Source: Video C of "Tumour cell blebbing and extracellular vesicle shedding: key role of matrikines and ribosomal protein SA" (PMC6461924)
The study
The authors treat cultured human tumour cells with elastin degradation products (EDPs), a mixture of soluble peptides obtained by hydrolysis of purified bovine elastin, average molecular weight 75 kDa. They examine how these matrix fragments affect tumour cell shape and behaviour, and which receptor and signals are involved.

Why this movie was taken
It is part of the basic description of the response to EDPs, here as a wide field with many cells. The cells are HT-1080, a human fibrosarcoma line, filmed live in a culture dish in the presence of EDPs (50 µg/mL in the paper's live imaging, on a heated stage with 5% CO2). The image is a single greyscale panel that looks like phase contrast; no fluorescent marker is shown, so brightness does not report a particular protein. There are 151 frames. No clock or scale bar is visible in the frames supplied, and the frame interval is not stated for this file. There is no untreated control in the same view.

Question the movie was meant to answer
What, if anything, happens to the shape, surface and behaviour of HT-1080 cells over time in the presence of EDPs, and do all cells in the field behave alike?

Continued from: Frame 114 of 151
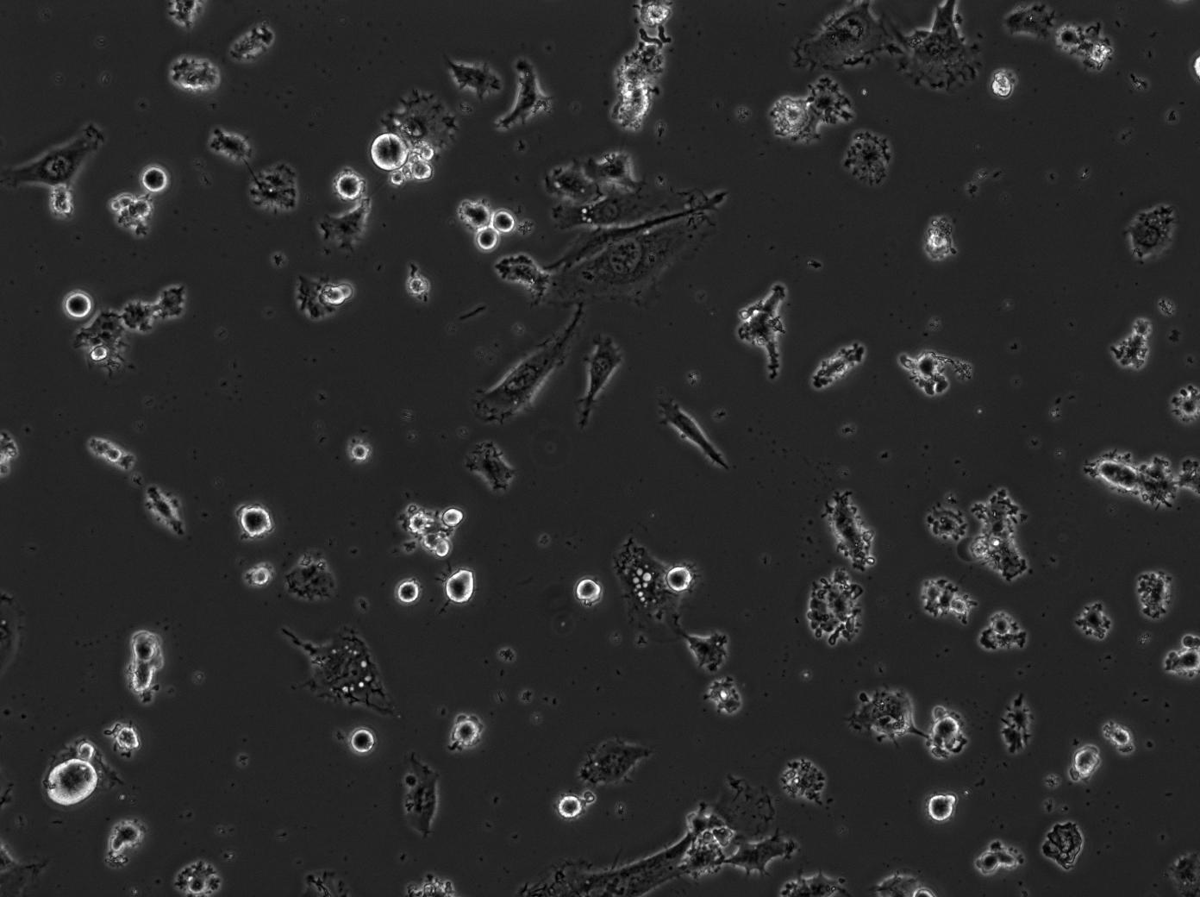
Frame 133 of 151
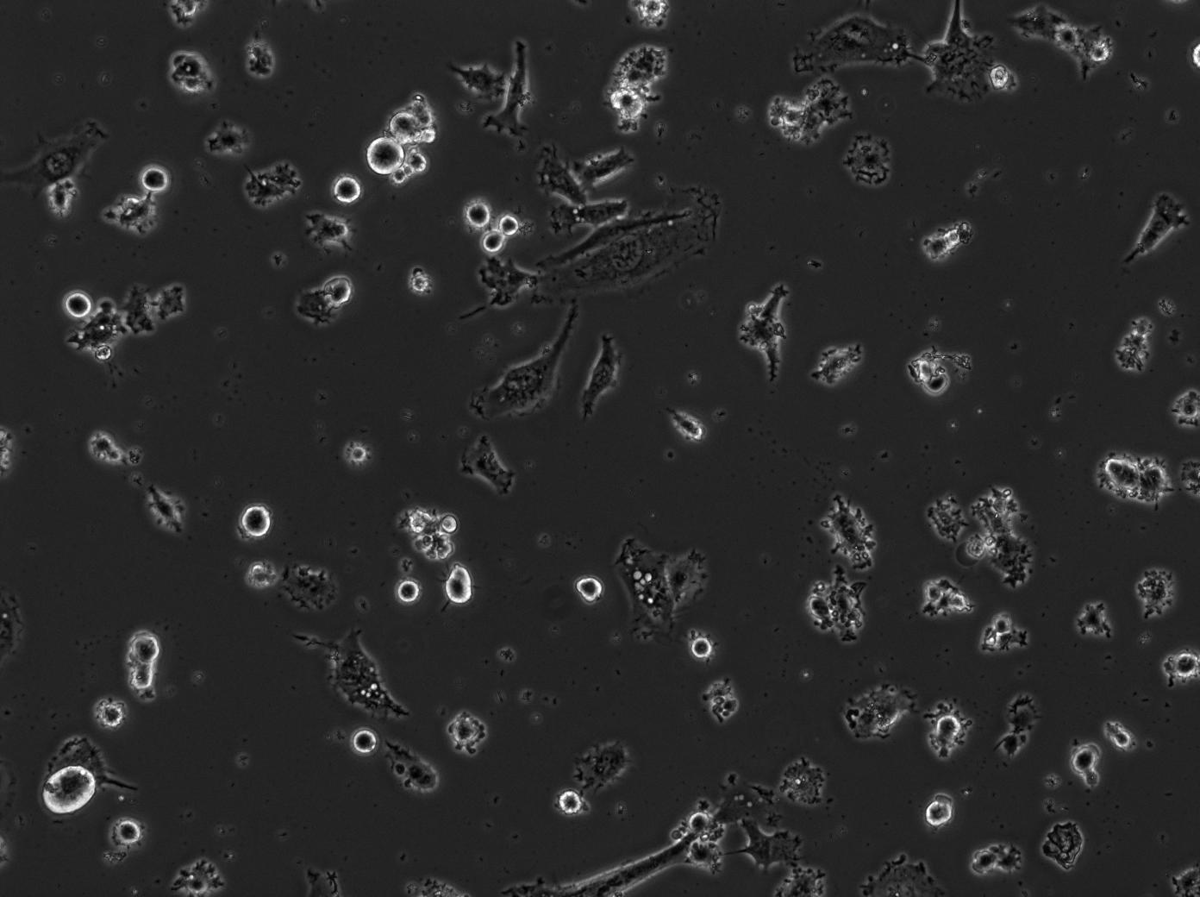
The cells keep switching state, and even a long-rounded cell can respread. At lower centre, the smooth sphere that had sat on the vesicle-rich flat cell puts out a thin ragged margin late in the interval, flattens over several frames and loses its bright outline, ending as a spread cell with a visible nucleus beside its former support. It began as the spindle on that sheet and rounded soon after the start, so it was alive throughout and its rounding was reversible. Just below, the cell once linked to the sheet withdraws and rounds as the sphere spreads.

Newly rebuilt polarity fails quickly elsewhere. The rod below the central group, which had just lengthened into a smooth spindle, shortens late to a compact body, probably because myosin tension outran its grip. The flat cell in the upper cluster likewise balls up into lobes beside its bright sphere. The body of the large bottom cell tightens into a narrow band, while its thin fan persists beyond the bright cells.

The rounded cell at far right gradually becomes a tailed spindle, and the cycling cell at lower left draws out into a polarised shape, its vesicles still visible. The giant sphere's partner spreads flat beside or beneath it and extends a narrow process, favouring carriage rather than engulfment. The central sheet holds, although the slender process over it retracts near its tip.

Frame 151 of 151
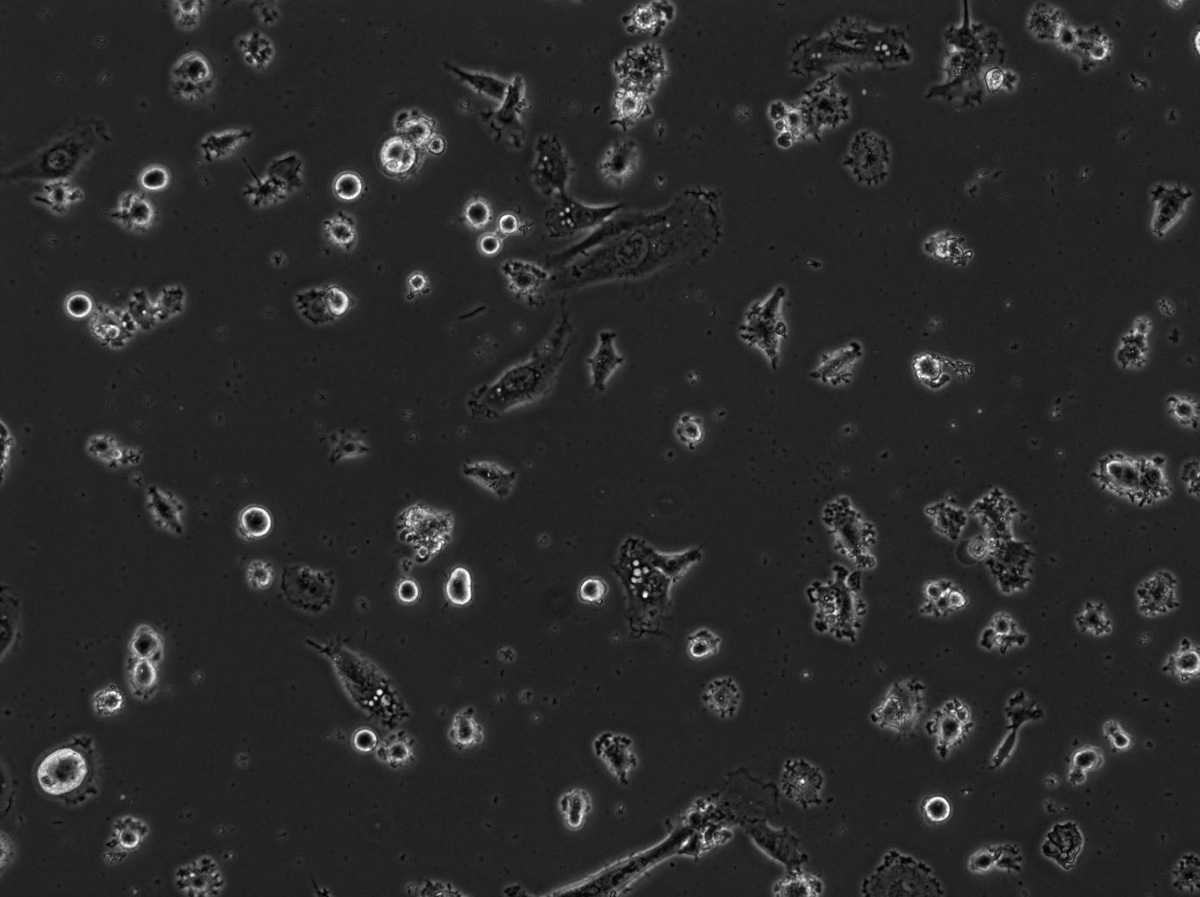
At the end the population is mixed but still mostly compact or blebbing: cells keep switching state, and recovery since the early collapse is only partial. The small round cell left of centre, rounded and blebbing since the start, gradually flattens into a star, while its triangular neighbour holds until the last step, then collapses. The cell left of the central sheet gradually draws in its ragged margin and becomes compact under blebs, and the far-right spindle shortens; probably tension again outruns adhesion. The bottom cell's taut band conversely ends beside a wide, thin sheet, and the former sphere at lower centre stays spread.

The lower-left cycling cell and the flat lower-centre cell keep prominent vesicles, so these persist rather than appearing briefly on respreading. The giant sphere's partner withdraws its process and remains a thin rim around it, leaving carriage or engulfment undecided.

The central sheet never collapses, although it has narrowed into an elongated shape, and net travel stays small. Reversible, probably actomyosin-driven blebbing fits best, but without a control its dependence on EDPs remains unproven here.

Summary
HT-1080 cell shape reflects a balance between adhesion, actin protrusion and actomyosin contraction. At frame 1 most cells are spread or spindle-shaped. Between frames 7 and 26 many lose anchorage, recoil or gradually shorten, and become compact bodies covered in changing blebs; by frame 21 these dominate the field. The phase-bright area, a rough index of rounding, rises about fivefold, from 0.5% of the field at frame 1 to a peak near 2.6% at frame 33. Bridges between cells keep failing through frames 33–58. Blebs form, retract and reappear elsewhere, so the cortex probably ruptures or detaches and then re-forms under myosin tension.

From about frame 26 some cells respread. One lower-left cell collapses at 40–41, is a broad thin sheet by 62–67, contracts again at 75–77, and is spread from about 95 to the end. A spindle on the lower-centre sheet rounds by 18, stays a smooth sphere for about 100 frames, then flattens at 124–131. Recovery is partial: the phase-bright area falls only to about 1.8% by frame 151, and most cells remain compact or blebbing. The central sheet never collapses, though it narrows, and net travel is small. No clock is available, so these times are frame numbers only.

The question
The movie answers the descriptive question partly. In the presence of EDPs, many HT-1080 cells contract, lose contacts and bleb dynamically (frames 1 to 21 show the shift; 39 and 44 the continued remodelling). They do not behave alike: the central sheet and the long cell below it stay spread, some smooth spheres hardly change, and others cycle (lower-left cell, frames 44, 67, 80, 95 and 151). Respreading argues against simple death in those cells, but not in all rounded ones: one sphere in the upper-left chain breaks into bright beads at 33–39, is still beaded at 80, and may have died. Without an untreated field or a known addition time, the movie cannot attribute this to EDPs rather than handling, imaging or medium, and it cannot identify a receptor or signal. The paper's untreated single-cell movie shows a spread, ruffling cell, but it lasts about two minutes and uses another imaging method, so it cannot serve as the control for these slow changes.

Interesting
1. Phase-bright vesicles are prominent in some respread cells (lower-centre cell from about frame 90, lower-left cell 108–151). Several spread cells already contain similar vesicles at frame 1, and the sudden appearance at 108 coincides with a focus change, so a true build-up is only modestly supported. They could be macropinosomes, lipid droplets or stress vacuoles. Fluorescent dextran uptake, a lipid dye and EIPA would separate these.

2. Large, well-spread cells resist contraction while neighbours collapse. Other work likewise induced blebbing in only a subset of HT-1080 cells and linked the difference to how vimentin filaments are distributed (PMC10778383). Stronger adhesions, lower myosin activity or different receptor levels could also explain it. The difference is clear, but its cause here is a guess. Imaging vimentin, paxillin and phospho-myosin, or plating on adhesive patterns of set size with and without EDPs, would test it.

3. The giant sphere moves with a smaller partner, which spreads around it by frame 133 and forms a thin rim at 151. This could be attached cargo or an early cell-in-cell event such as entosis. Confidence in association is fairly high, in engulfment low. Confocal stacks with differently labelled cells and a viability dye would decide.

